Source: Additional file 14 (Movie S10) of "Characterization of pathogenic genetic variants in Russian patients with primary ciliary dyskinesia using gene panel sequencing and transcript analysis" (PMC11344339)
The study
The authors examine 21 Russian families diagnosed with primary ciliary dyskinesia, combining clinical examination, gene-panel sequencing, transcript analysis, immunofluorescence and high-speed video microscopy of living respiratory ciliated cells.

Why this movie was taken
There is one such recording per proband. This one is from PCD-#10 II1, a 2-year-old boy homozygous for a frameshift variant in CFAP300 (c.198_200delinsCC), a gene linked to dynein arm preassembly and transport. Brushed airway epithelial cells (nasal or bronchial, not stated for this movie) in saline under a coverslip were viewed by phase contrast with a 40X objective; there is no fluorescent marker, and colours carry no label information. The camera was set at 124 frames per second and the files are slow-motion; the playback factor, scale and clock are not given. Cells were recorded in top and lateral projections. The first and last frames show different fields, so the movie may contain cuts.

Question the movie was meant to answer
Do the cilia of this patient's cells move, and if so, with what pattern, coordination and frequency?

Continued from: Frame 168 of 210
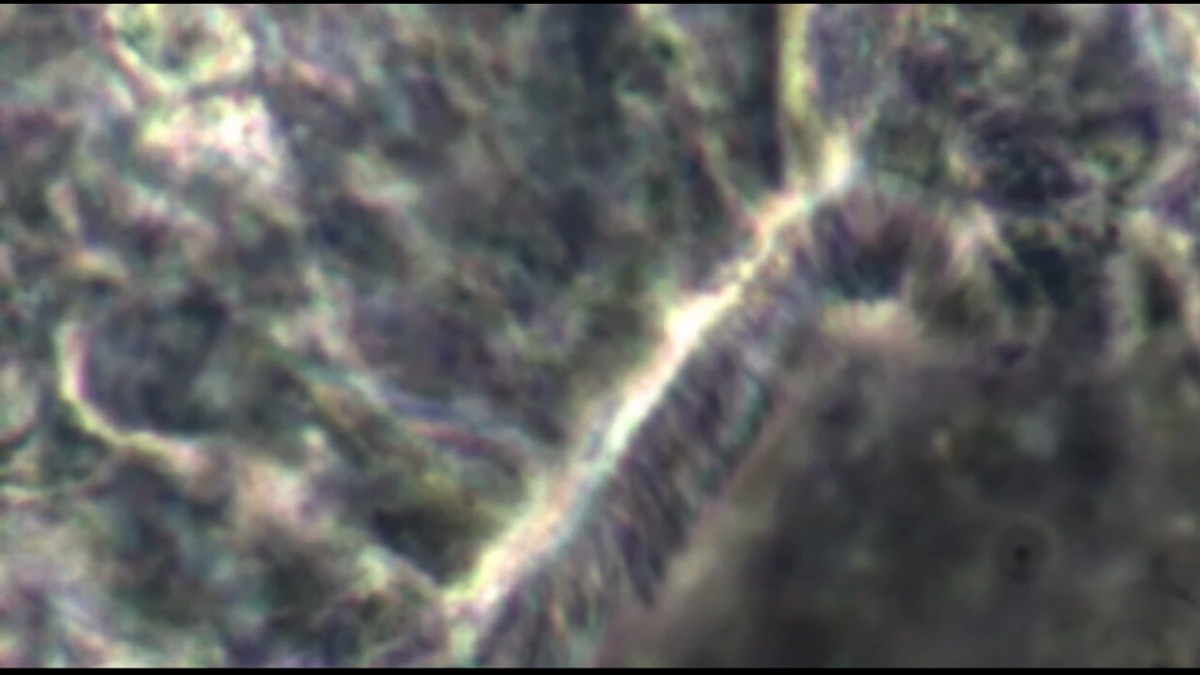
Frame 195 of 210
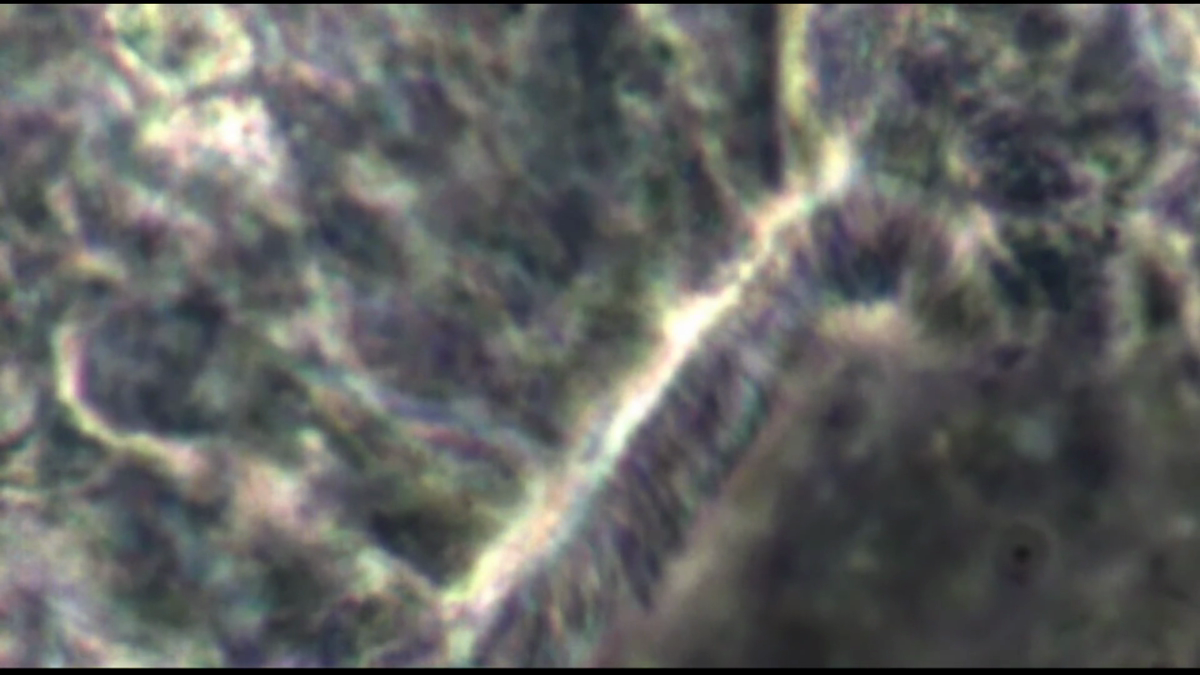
The cilia of this second group still do not beat. Shafts along the apical border keep their slant and spacing, and the fan at its bend keeps its spread in every frame. If file frames match camera frames, stillness here now spans about 0.68 s, some six to seven healthy beats. The specimen goes on drifting very slowly as one piece, and the cilia move with their own cells. That drift shows most at the high-contrast cell borders deep in the tissue, so the larger differences there are not cell activity, and the ciliary brush shows no bending above the recording's noise.

For these two borders, the beat frequency is therefore effectively zero, leaving no stroke pattern or coordination to describe. In PCD generally, such immotility abolishes mucociliary transport and leaves clearance largely to coughing. Well-grown but motionless cilia fit loss of CFAP300-dependent dynein supply, though the movie shows neither the arms nor an independent test of cell viability. Rarer or slower twitches outside these short clips also remain possible.

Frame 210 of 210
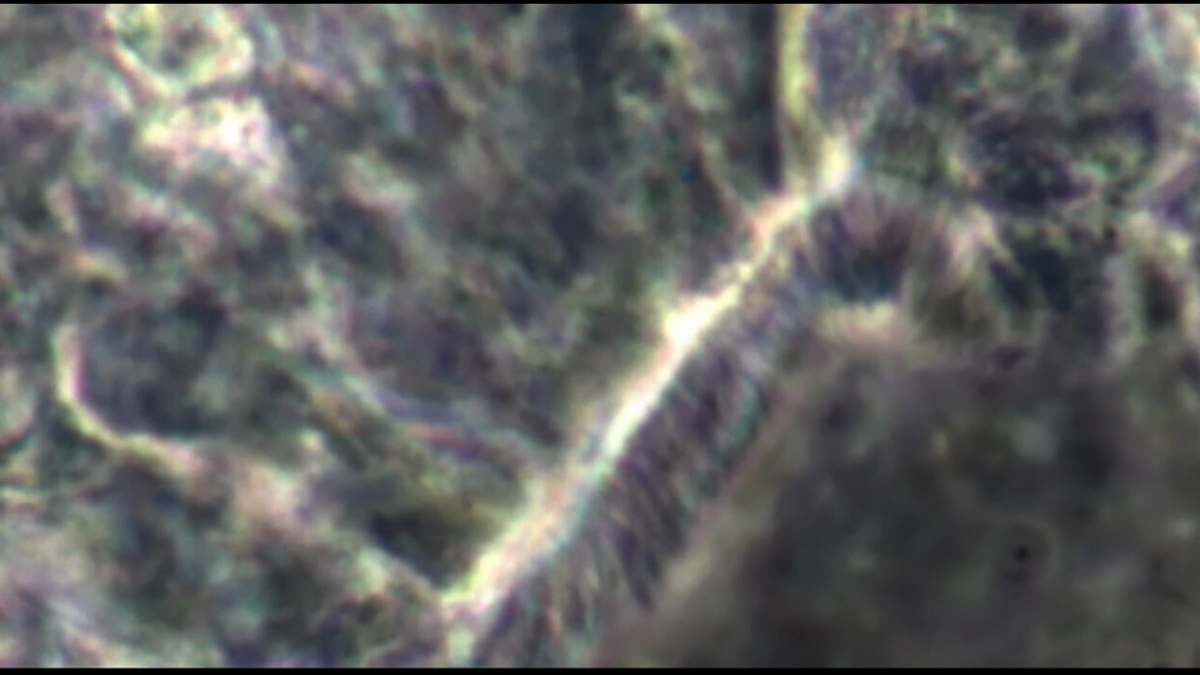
The cilia of this second group stay motionless to the end of the recording. Shafts along the apical border keep their slant and the fan at its bend keeps its spread. If file frames match camera frames, stillness here totals about 0.8 s, roughly eight healthy beats. Over that time cells and cilia have crept together by only about 2–3% of the brush height, a passive drift of the specimen. Even a much slowed beat should have moved the tips part of the way through a stroke relative to their cells, and they did not.

The movie's answer is therefore that these cells build well-formed ciliary brushes that do not move, in two separate fields, so no frequency or coordination can be measured. "Effectively zero" in my last note still depends on the unknown playback factor and on clips this short. The likeliest cause is axonemes lacking dynein arms after CFAP300 loss. Other patients homozygous for this same variant had outer and inner arms missing on electron microscopy (PMC9561811, PMC12347484), but showing it in this boy would need dynein immunofluorescence or electron microscopy of his own cells, and a viability check would exclude cells that had simply stopped beating.

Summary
Airway cilia beat when ATP-driven dynein arms slide axonemal doublets and other axonemal structures turn that sliding into bending. Dynein arms are preassembled in the cytoplasm and then carried into the cilium, a supply in which CFAP300 takes part. In other patients with this same homozygous variant, axonemes lacked outer and inner arms and most had static or nearly static cilia, though one had stiff, unsynchronised beating at about 12 Hz (PMC9561811, PMC12347484).

This boy's cells have built dense ciliary brushes, but the cilia do not visibly move. In the first clump (frames 1–110, about 0.9 s if file frames match camera frames), the curved tuft and apical fringe hold their posture, while a small L-shaped filament beside them slowly pivots by roughly 25 degrees, which shows that the footage is not frozen. After a cut, a second group (frames 111–210, about 0.8 s) keeps its slanted shafts and the fan at the border's bend equally still; cells and cilia only drift together by 2–3% of the brush height. Each span would cover roughly eight or nine healthy beats. Neither field shows a stroke, a travelling wave or a flicker above recording noise. Axonemes lacking working dynein are the likely cause, but the arms are not visible here.

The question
The cilia in these two fields do not visibly move, so they have no beat pattern, coordination or measurable frequency. A regular sway of the whole brush by about 1% of its height should have been detectable, so a weak coordinated flicker at near-normal frequency is also unlikely. The movie answers this clearly for the cells shown, and only partly for the patient's epithelium as a whole. Frames 1, 28, 55, 82 and 109 show it in the first clump, and frames 111, 141, 168, 195 and 210 in the second; the change between frames 110 and 111 is a cut. In the study's recording of another patient, PCD-#21, cilia do beat, in one field about once every 14 file frames. If that file plays at the same rate, each clip here spans seven or eight such beats. The real duration still depends on the playback factor, so rare or very slow twitches remain possible. The result fits CFAP300 loss but does not prove it, because poor sample viability could also stop cilia.

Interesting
First, neighbouring immotile cilia share a slant in the second group, and the first clump's tuft has a common curve. In a patient with the same variant the basal feet pointed in disorganised directions, perhaps because ciliary motility is needed to align them (PMC9561811). Passive combing by brushing, mucus or coverslip pressure is therefore probably the better explanation here, although partial alignment is not excluded. Basal-foot orientation by electron microscopy in this boy's cells, compared with healthy and other immotile samples, would test this.

Second, the brushes look dense and fairly even in height, suggesting that ciliary assembly tolerates this variant. Electron microscopy of a patient with the same variant agrees, with many ciliated cells and normally arranged microtubules (PMC9561811). I am fairly confident about the appearance, but not about normal length or number, since there is no scale. Acetylated-tubulin staining with measurements against controls would settle it.

Third, granules inside the first clump's cells hold their places along with the cilia. The clip may simply be too short to show transport, or the cells may be inactive; I cannot tell which. Longer recordings with a viability dye would help, as would regrowing the cells in culture. In three other patients with this variant, regrown cilia stayed immotile or nearly so (PMC12347484), which favours an inherited defect over sample damage; the same test has yet to be shown for this boy's cells.

